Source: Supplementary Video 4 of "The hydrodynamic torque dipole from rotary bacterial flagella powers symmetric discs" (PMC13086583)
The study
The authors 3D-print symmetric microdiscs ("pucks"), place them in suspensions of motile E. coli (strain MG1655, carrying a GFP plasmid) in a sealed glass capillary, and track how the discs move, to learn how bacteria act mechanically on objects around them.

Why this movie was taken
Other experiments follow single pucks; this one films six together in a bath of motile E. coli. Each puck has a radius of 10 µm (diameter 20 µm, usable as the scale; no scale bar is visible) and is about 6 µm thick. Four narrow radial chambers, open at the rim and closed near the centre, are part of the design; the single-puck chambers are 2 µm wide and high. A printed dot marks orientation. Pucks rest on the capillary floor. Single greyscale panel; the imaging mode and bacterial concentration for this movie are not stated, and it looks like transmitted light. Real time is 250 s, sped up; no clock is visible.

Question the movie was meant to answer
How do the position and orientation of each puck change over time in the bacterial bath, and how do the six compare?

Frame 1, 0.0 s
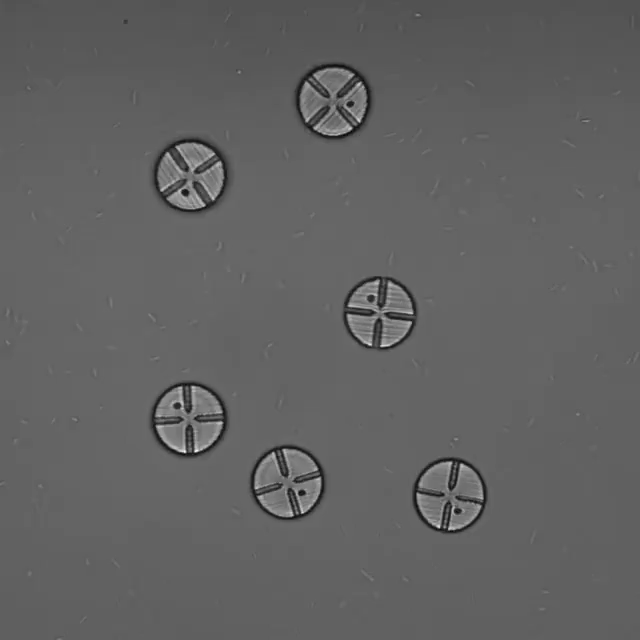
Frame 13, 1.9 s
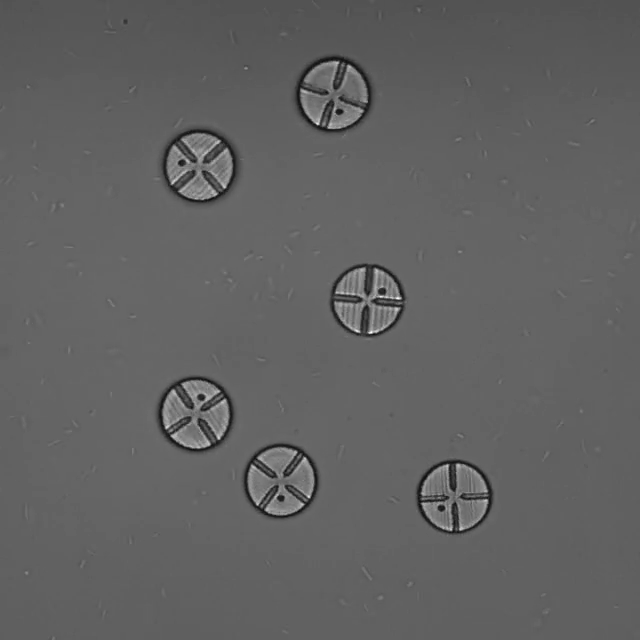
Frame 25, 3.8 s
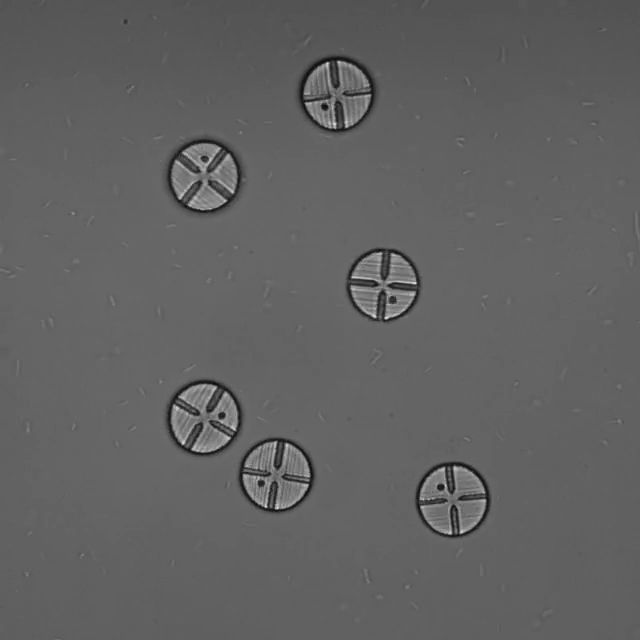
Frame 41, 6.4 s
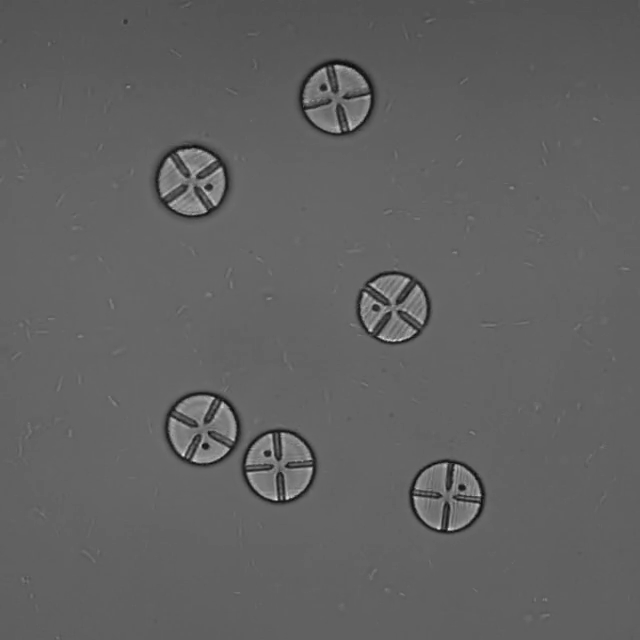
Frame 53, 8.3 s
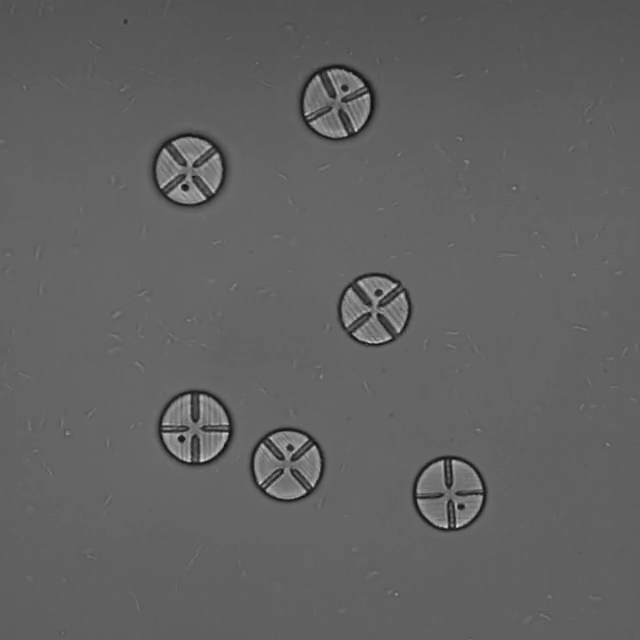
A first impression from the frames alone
Symmetric pucks all spin persistently with one handedness, so the chirality must come from the bacteria. Seen: all six dots advance clockwise as displayed for 250 s, by about 18 to 36 turns, with no sustained reversal, whatever the starting orientation, position or neighbours. The disc and its radial chambers have mirror symmetry, so the shape cannot choose a direction, and pushes along the chambers pass through the centre and give no torque. Established: an E. coli body and its flagellar bundle counter-rotate, and near a surface this yields opposite sideways forces at the two ends. Inference: cells held radially in chambers, body inward and bundle toward the rim, turn this torque dipole into a twist about the vertical axis. The outer force has the longer lever arm, so every occupied chamber adds the same sign wherever the cell sits. That would let an object with no chirality read out swimmer handedness. The movie resolves no cell doing this.

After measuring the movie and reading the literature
Six near-symmetric discs all spin clockwise
All six tiny discs in a bath of swimming E. coli turn clockwise for over four minutes, as the source paper already reports and explains by the counter-rotating body and flagella of trapped bacteria, although at least one disc spins several times faster than the paper's own speed-per-cell-length trend would give.

First, what could not be tested: no movie contains paralysed cells, reversed motors or inverted pucks, and no bacterium is resolved inside a chamber here. This movie alone therefore establishes the handedness, not its cause.

The handedness is real. All six pucks turn clockwise through 250 s, 17.9 to 35.6 turns, and none of 520 steps per puck is backward. One puck slows strongly twice, once touching a neighbour and once with none near.

The other movies fit, one puck each. Without chambers the spin is clockwise but 60-120 times slower; with four occupied chambers it is 0.175 rad/s; in an open channel the puck turns clockwise and then partly reverses as the cell leaves.

One premise is slightly wrong. In every puck the printed dot is 52-53 degrees from one chamber, not 45, always on the same side, and five of six chamber skews share a sign, though all are within 0.1 um. A shared printing bias cannot be excluded from this movie. The paper makes it unlikely: an empty chambered puck barely rotates until a cell enters, and the channel response keeps its sign for both entry sides.

The explanation is the paper's title. Confined E. coli, with body and flagella spinning oppositely, drag the roof sideways in opposite directions at two points, and the couples add. Fig. 4e-f is this experiment, with "All pucks spin clockwise" and six traces whose end angles match mine. The nearest other paper I opened tilts its chambers because radial ones were expected to give no torque (PMC5493761).

One result counts against a simple sum. The Fig. 4f inset, matched by colour and end angle to puck 0, shows about eight cells in file, roughly 20 um of body by eye. The steepest reading of Fig. 4b's four-cell data predicts about 0.25 rad/s and the model about 0.18; the puck runs at 0.80. By the same slope all six would need 36-72 um of cells, against 31-33 um of chamber in single file. The paper notes the faster spin but, in the text I read, not this gap. Different mobility, gap, chamber size or motor torque could explain it, and only one puck's cells are visible.

The pucks' centres also circle, but only two of six beat my stricter control, so I leave that unclaimed. The finding itself is the source paper's main result and scores low.

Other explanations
Rim collisions by clockwise-circling cells: same sign, but 0.0076 rad/s in Video 1 and about 0.01 in Fig. 1c against 0.45-0.90 (different bath); sole driver 2%. Printed asymmetry: dot offset identical and facing shared in 6/6, and axis offsets lean one way (5 of 6), so this movie cannot exclude it; but an empty chambered puck barely rotates until a cell enters (one trace, Fig. 1e) and the channel puck reverses on exit; sole driver 4%. End-wall or side-wall pushing: end-wall estimate 0.002 rad/s per cell, tenfold too small, and channel pucks have no end wall; sole driver 2%, but as an extra contributor with crowded chambers it is untested and could share in the unexplained speed. Bulk swirl or coupling: rate correlations between pucks range from -0.68 to 0.49; 1%. Tracking or display artefact: under 1%.

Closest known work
PMC13086583 (source; opened): same movie, same observation, same mechanism; the reader's larger lever arm for the outer force is the paper's couple. Left over: the speed shortfall of the length trend in this movie and the orbiting centres. PMC5493761 (opened) is the nearest other paper: bacteria in rotor microchambers, speed linear in cell number, but chambers tilted 45 deg because radial ones 'would result in a zero torque'; there thrust with a lever arm drives it. PMC4438609 (abstract only): surface-set handedness of circling E. coli, no driven object. Source ref. 20 (clockwise aggregates) not found by my search and not opened.

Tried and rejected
Orbiting centres: each puck's velocity is partly fixed in its own frame (20-s mean 0.5-2.7 um/s, above a counter-rotating control in 6/6). A stricter control, other pucks' velocities in the same frame, was exceeded in only 2 of 6 (pucks 2 and 3); since rates are similar that control is weak, so I do not claim a cause. Puck 3 slowing by contact: distance-rate correlation -0.11, and one slow episode occurs with no neighbour near, so contact is not the general cause. Cell entries read from chamber brightness: not resolvable. Alias, duplicate frames and drift: excluded.

